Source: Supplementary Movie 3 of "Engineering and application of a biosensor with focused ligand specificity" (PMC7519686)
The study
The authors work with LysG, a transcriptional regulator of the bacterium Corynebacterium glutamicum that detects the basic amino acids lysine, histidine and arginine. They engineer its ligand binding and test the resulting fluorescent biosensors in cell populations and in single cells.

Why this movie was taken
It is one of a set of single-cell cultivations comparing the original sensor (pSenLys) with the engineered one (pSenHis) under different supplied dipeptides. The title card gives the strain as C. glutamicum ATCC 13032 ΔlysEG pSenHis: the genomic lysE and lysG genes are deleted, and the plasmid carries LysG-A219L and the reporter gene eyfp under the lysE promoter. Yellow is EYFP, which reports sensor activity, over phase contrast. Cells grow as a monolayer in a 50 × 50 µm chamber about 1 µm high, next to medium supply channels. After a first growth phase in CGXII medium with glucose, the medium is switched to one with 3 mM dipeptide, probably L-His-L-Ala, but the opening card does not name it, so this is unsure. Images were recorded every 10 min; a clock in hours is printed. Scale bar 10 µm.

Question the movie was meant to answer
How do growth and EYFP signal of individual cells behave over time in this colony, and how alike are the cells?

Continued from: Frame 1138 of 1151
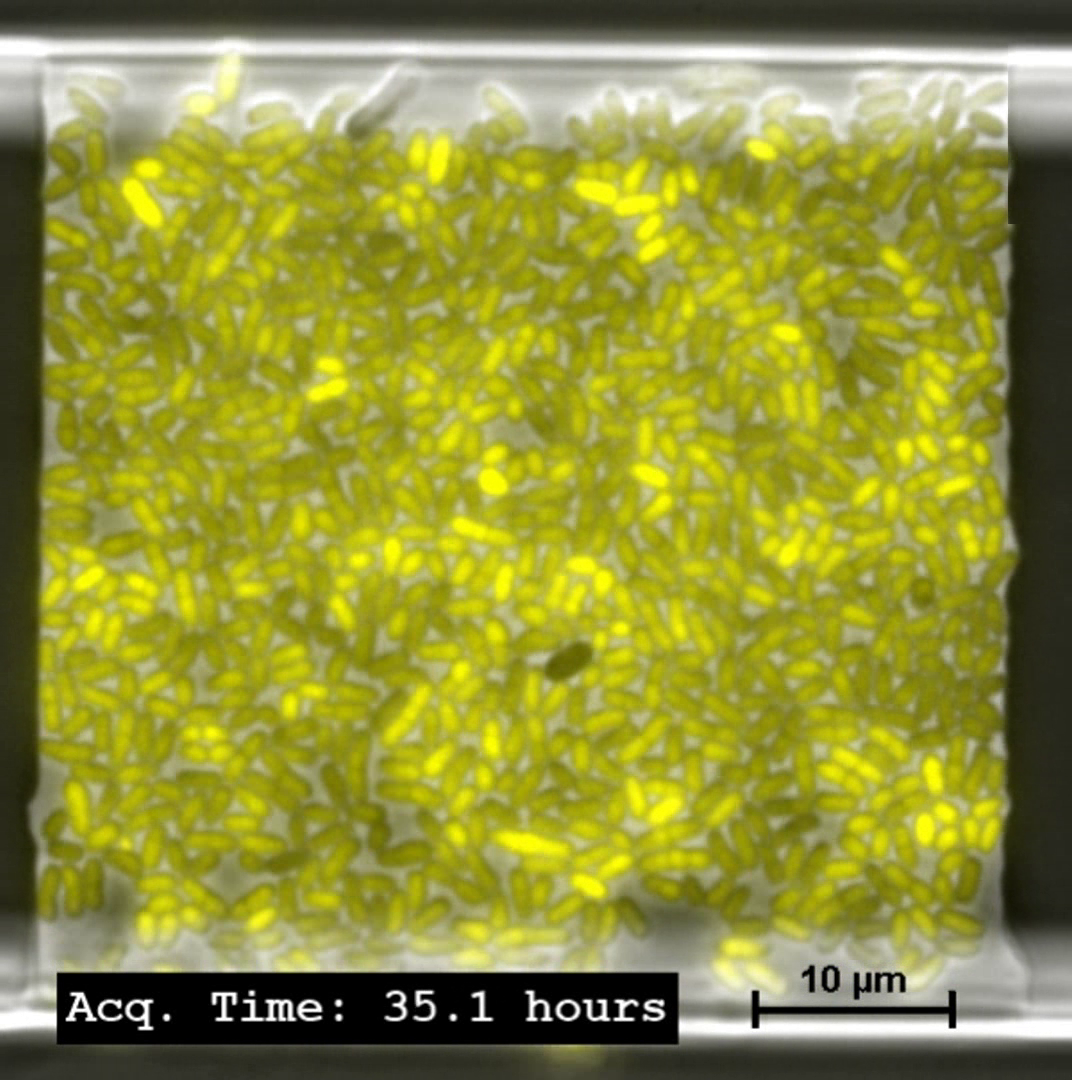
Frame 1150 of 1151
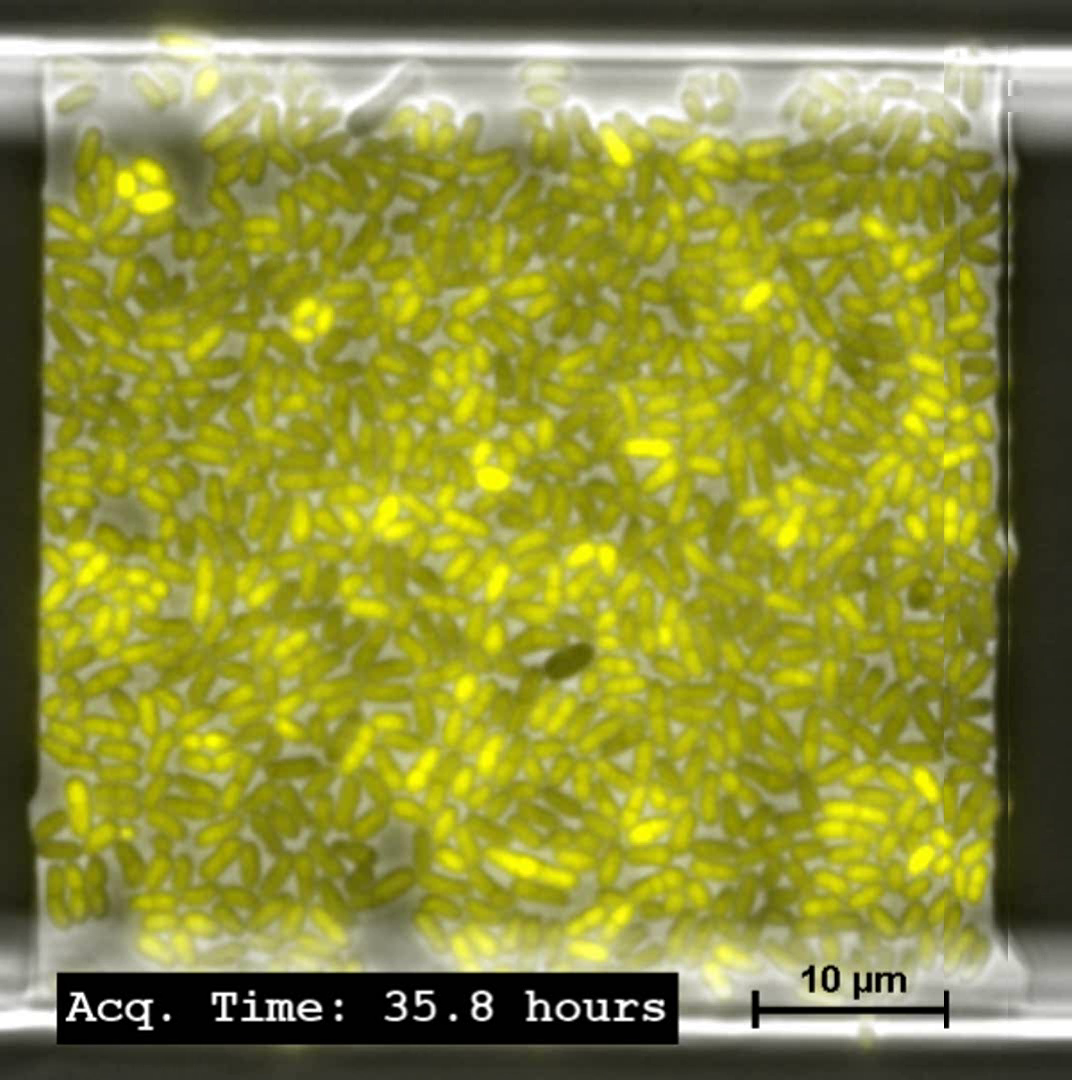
The colony ends close to a steady state: overall EYFP slips only a few percent from 35.1 to 35.8 h, continuing the slight late decline, while growth keeps replacing lost cells. Gaps opened near the upper margin and inside the layer by 35.5 h and had mostly closed by 35.8 h.

Very bright cells can still divide. A bright pair in the upper interior became a ring of about four by 35.5 h, and the large bright rod near the upper left corner gave a compact bright group by 35.8 h. The daughters stay bright because they share their mother's EYFP at about the same concentration, so bright families need not mean inherited differences in expression. Another bright group moved into the upper margin and mostly disappeared, probably washed out by position.

A stout bright cell in the interior remains undivided, and the central dim cell and dark upper rod remain inert. Nearly all growing cells thus responded, but to differing degrees. In a companion movie the same strain stays dark with Ala-Ala, so the response needs the histidine part of the dipeptide rather than a dipeptide as such.

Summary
*C. glutamicum* carrying pSenHis uses LysG-A219L to drive *eyfp* when a basic amino acid, here probably histidine released from His-Ala, accumulates inside the cell. On glucose, about nine cells grew to roughly a hundred by 5.4 h (doubling time about 1.5 h) and about a thousand by 14.7 h, with no visible EYFP. Rods shortened from a median of about 2.3 µm at 5.4 h to 1.7 µm in the full chamber, probably because nutrients or oxygen became limiting.

The card places the His-Ala switch at about 14.7 h, though its exact time is unsure. About half the colony was lost abruptly between 15.8 and 16.1 h; the rest were still essentially dark at 16.1 h and showed faint EYFP at 16.5 h. Survivors lengthened, divided and brightened together, so synthesis outpaced dilution. EYFP rose until about 26.5 h, held a rough plateau to about 34 h, and slipped by some 10% by 35.8 h, while growth refilled gaps and pushed cells into the channels. Sustained EYFP despite this turnover implies continued promoter activity.

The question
The movie answers this partly. Growth continued before and after the switch (5.4, 14.7 and 24.5 h), so the dipeptide did not stop it. The on/off response was very uniform: every cell was dark at 14.7 h, and nearly all growing cells had EYFP by 18.5 h. Its level varied by about 15–20% between cells, a relative spread that fell as the signal rose and increased slightly late. Interior cells were brighter on average, yet very bright and moderate cells touched at 24.5 and 35.8 h, and a few non-growing cells stayed dim or dark. Crowding, washout, glow and saturated bright cells prevent exact growth rates, lineages or spread. Companion movies help, if their displays are comparable: pSenHis cells stay dark with Ala-Ala, glow very weakly with Lys-Ala, and respond clearly but patchily to Arg-Ala, while pSenLys also responds strongly to His-Ala. The response thus needs a suitable basic amino acid and favours histidine over lysine, but does not exclude arginine.

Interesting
1. The central dim cell and dark upper rod neither grew nor lysed for many hours, and a similar rod lay at the upper margin by 14.7 h. They are probably dormant or dead (moderately sure). Viability and membrane-potential dyes, then regrowth in fresh medium, would distinguish these.

2. Rods shortened in the packed layer before His-Ala, lengthened to about 2.1 µm after the switch and thinning, and shortened again by 24.5 h. Rods also lengthened after the switch in the Ala-Ala and Lys-Ala movies, where the layer stayed full, so thinning is not required and the new medium probably contributes (moderately sure). Varying chamber depth, oxygen or glucose without dipeptide would test this.

3. Very bright cells form small groups, and some divide into bright daughters by 35.8 h; brightness is not linked to rod length. This could reflect inherited EYFP alone, or inherited plasmid copy number or histidine pool (unsure). Lineage tracking with a constitutive second reporter on the plasmid, plus removal of His-Ala to follow dilution, would separate these.

